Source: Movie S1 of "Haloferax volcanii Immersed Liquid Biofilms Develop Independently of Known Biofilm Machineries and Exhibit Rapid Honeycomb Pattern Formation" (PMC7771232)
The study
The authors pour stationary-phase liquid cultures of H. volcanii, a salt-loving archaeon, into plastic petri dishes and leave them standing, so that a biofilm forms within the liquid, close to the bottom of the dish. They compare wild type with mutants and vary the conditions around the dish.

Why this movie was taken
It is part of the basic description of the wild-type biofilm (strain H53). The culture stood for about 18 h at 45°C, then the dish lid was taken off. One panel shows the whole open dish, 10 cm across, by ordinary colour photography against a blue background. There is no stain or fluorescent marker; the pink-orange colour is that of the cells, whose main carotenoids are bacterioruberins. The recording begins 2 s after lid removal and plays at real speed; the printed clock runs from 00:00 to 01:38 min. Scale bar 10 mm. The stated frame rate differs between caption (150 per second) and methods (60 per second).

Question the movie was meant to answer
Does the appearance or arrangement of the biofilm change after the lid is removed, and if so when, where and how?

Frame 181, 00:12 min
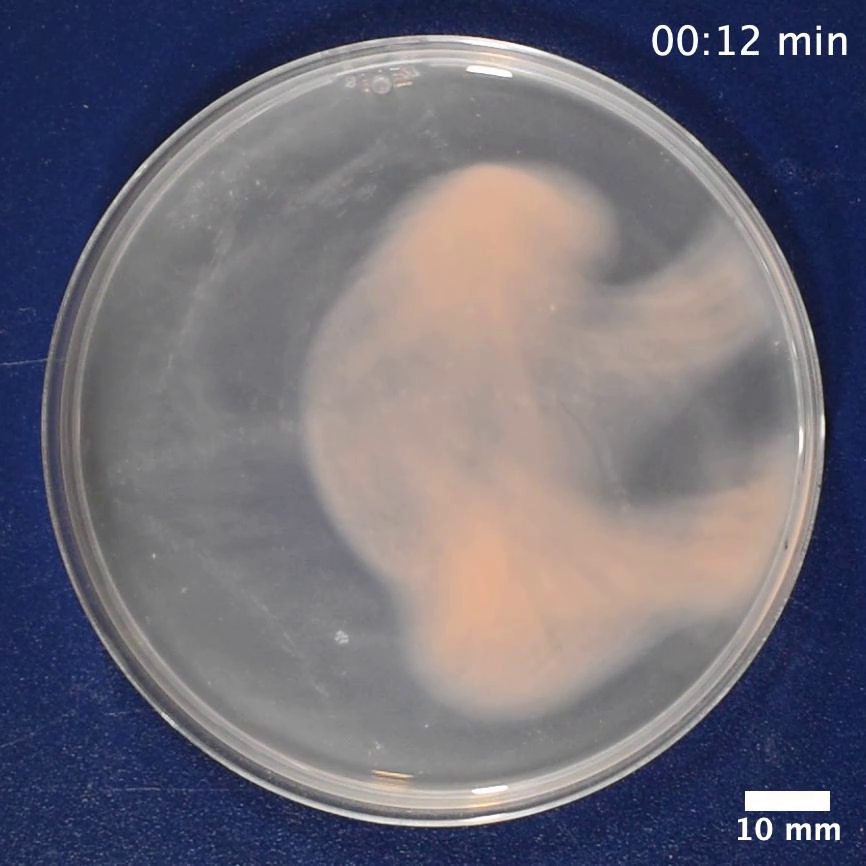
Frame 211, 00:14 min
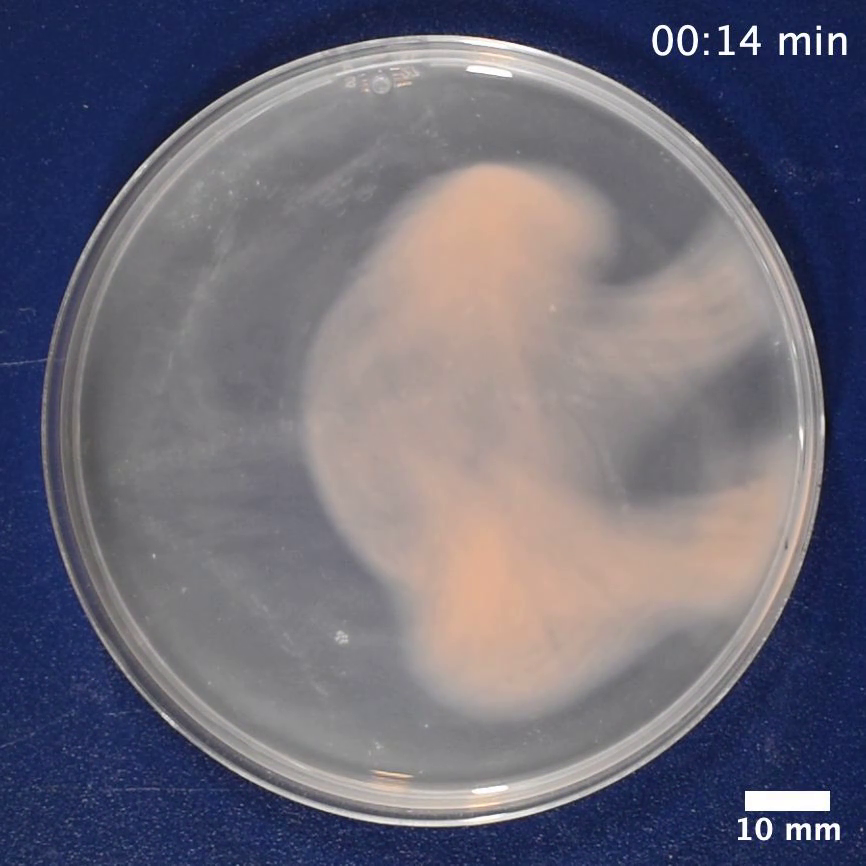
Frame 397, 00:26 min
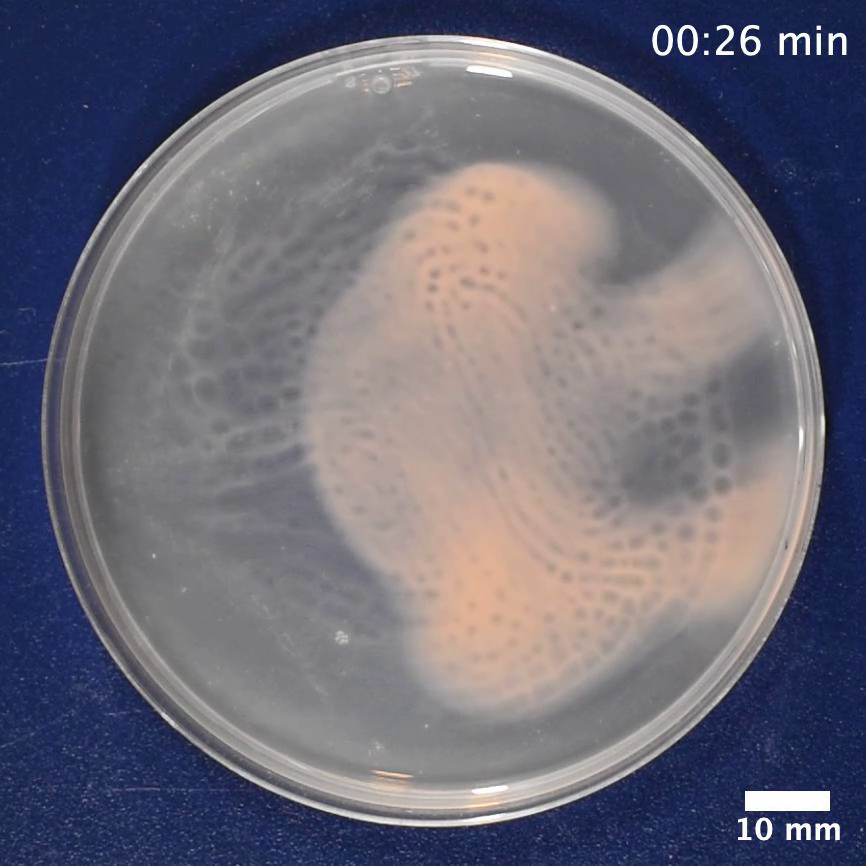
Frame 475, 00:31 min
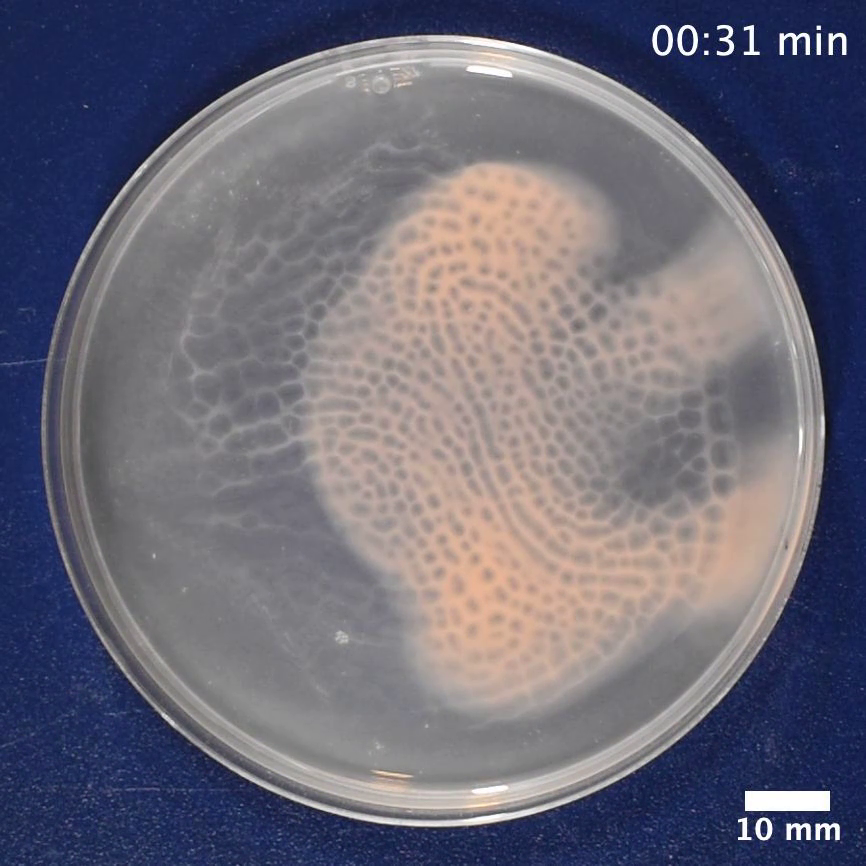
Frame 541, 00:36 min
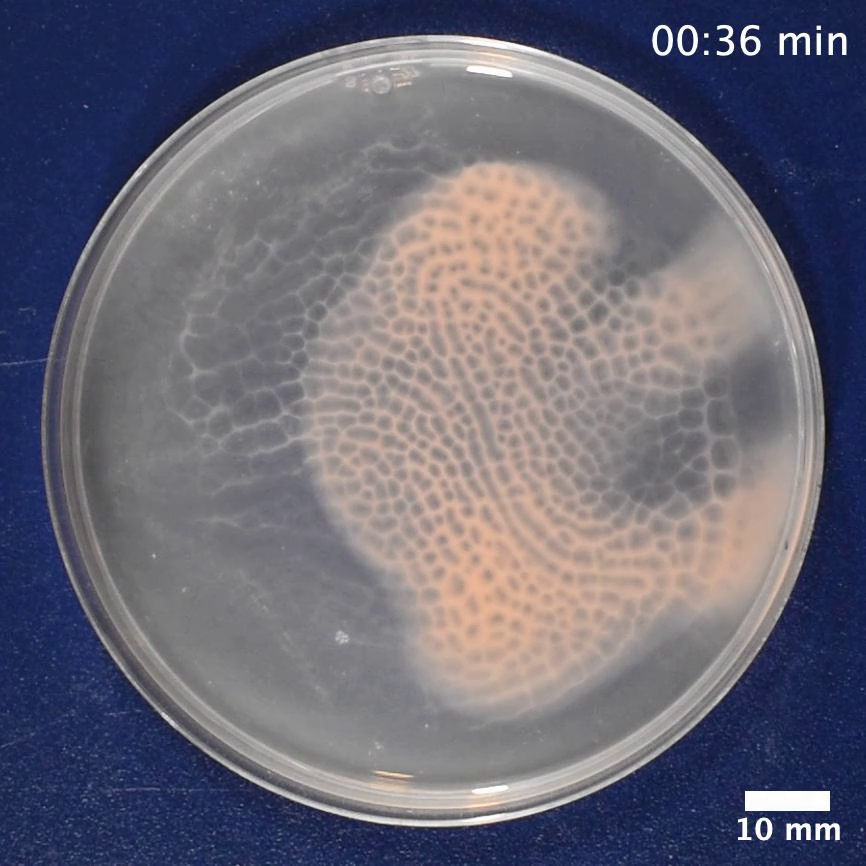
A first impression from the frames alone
Onset order does not follow cell density: the densely pigmented hooked lobe patterns before the thinner central veil. Seen: clearings open early in the sparse half and gap, but also by 00:22 inside the densely pigmented hooked lobe. The thinner central veil is still nearly smooth at 00:26 and fills only by about 00:28-00:31. In the veil, clearings appear near its outer margin and gap side before its middle. This weakens the explanation that thin regions pattern first because fewer cells must be moved. Inference: onset time could instead map the height of the cell layer in the liquid (higher layers are met first by sinking liquid), local liquid depth or cooling, or a disturbance advancing inward.

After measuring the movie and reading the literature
Cell density alone does not time the honeycomb
In two filmed dishes of salt-loving archaea opened to the air, nearly empty areas tended to form honeycomb holes early, but within the dense cell layer a thick clump broke up before a thinner part, so cell density alone does not set the order.

Not tested, and not testable here: temperature, flow, layer height, liquid depth or dead-cell controls. What follows is an order of events in two dishes; its cause is inferred.

After the lid is lifted from a standing culture of Haloferax volcanii, the pink cell layer breaks into a honeycomb of clear holes. The first reader noticed that a dense lobe broke up before a thinner central sheet and argued that this weakens the idea that thin regions go first.

The observation holds. In start-time maps, all 9 blocks of the hooked lobe's interior, 9 of 9 of the bottom lobe (8 of 9 by a second threshold) and 8 of 8 of the lower arm precede the median of the central sheet. Single holes show a weaker lead: 17 of 28 in the hooked lobe. The sheet ends with the strongest contrast and grows as fast as the lobe once begun, so it is late, not hard to see. But only the inner hook is early; its outer curl is the last region measured.

The wider claim must be narrowed. Across the whole dish, nearly empty areas included, denser places do start later, in both dishes (rank correlation +0.50 and +0.60, intervals above zero). Only inside the cell layer does density stop predicting lateness (-0.21 and -0.08, both intervals including zero). In Movie S2, 19 of 19 holes in the densest core precede the median of the thin upper edge. So density is at most part of the story: 2 of 2 dishes.

In the first dish the middle of the layer is last (rank correlation with radius -0.60), but the second dish does not show this (+0.12, interval including zero), and in the first the linear fit is weak at absolute thresholds. An inward-moving disturbance is therefore not established.

The likeliest cause is passive convection: evaporation leaves cold, salty liquid on top, which sinks and parts the cells. The paper's triggering by dry air, slower start at room temperature, and similar timing in non-motile mutants fit this. Layer height, depth, rim cooling and chance first sites all remain possible for the timing map.

The source paper is the nearest known work. It says the pattern begins in one or two sections and spreads, and Fig 2B already magnifies the early holes in the dense lobe. Its Fig S5 shows a related species patterning most clearly in thin margins, as the whole-dish trend would predict. What is left as new is a measured start-time map from two dishes: a modest addition.

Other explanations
Overlapping, so percentages do not sum to 100. (1) Thin regions first because fewer cells are moved. For: whole-dish rho +0.50 and +0.60, both CIs above zero; H. mediterranei Fig S5 shows the thin margin most clearly patterned. Against: inside the biofilm rho is -0.21 and -0.08, and dense parts lead thinner parts in both dishes. Whole-dish contributor 50%; sole cause 7%.
(2) Detection limit. Against: veil has the highest final contrast; the order holds at absolute, 25% and 50% thresholds and in hole tracing. 3%.
(3) Stronger evaporation or cooling near the rim. For: S1 biofilm rho with radius -0.60 (CI -0.82 to -0.32), all four sectors; early rim in S2. Against: S2 biofilm +0.12; late S1 outer hook at 30 mm; low R2 at absolute thresholds. 30% as main cause in S1.
(4) Layer height: higher layers are met first by sinking liquid. For: the late outer hook and late S2 upper edge are tapering margins that may lie low (guess). Against: tapering W margin and sparse wisps are early; height unmeasured. 25-35%.
(5) Local depth or a curved dish floor. For: finer spacing in the late centre (spacing-onset rho about -0.3 in S1). Against: confounded with radius; S2 rho about -0.1. 15%.
(6) Disturbance spreading from a few first sites (tilt, touch, drift): isolated early holes with later neighbours. Not separately tested. 20%.
(7) Active cell response: non-motile and pilus-less mutants have similar timing; no dead-cell control. 5%.

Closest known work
Nearest, opened: PMC7771232 (source). Same event and movie; reports local start then spread and pictures early holes in the dense lobe. Left as new: only the measured start-time map and its comparison with pigment and radius in two dishes. PMC4180959 (passages opened): H. volcanii liquid biofilms move after tapping or lifting the dish, not when heated or fixed; over hours, no onset map. PMC12806025 (passages opened): B. subtilis plume lattice; spacing falls with density and rises with depth; swimming-driven, closed chambers; no onset-order map. PMC11831166 (search opening only): cellular convection in evaporating liquid films, no cells. From memory, not found in searches 23 and 31 and so untested: Dunstan et al. 2018 on evaporation-driven convection in non-motile bacteria, probably nearest in mechanism.

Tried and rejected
First map used a wrong dish centre; redone. 'Density is irrelevant': rejected, whole-dish rho positive with CI above zero in 2 of 2 dishes. 'Wall-to-centre rule': not supported inside the S2 biofilm, weak linear fit at absolute thresholds in S1. Pigment with a quadratic term within the S1 biofilm: R2 at most 0.05. Hole spacing as depth proxy: confounded in S1, near zero in S2. Growth-rate difference as cause of veil lateness: no. Region comparison veil margin against veil by absolute hole onset was not significant (p=0.08), though it was at the relative threshold (0.003). Earlier hole p values treat neighbours as independent; block counts replace them. S2 rim onsets near 16 s are upper bounds; dropping them leaves S2 whole-dish rho +0.57.

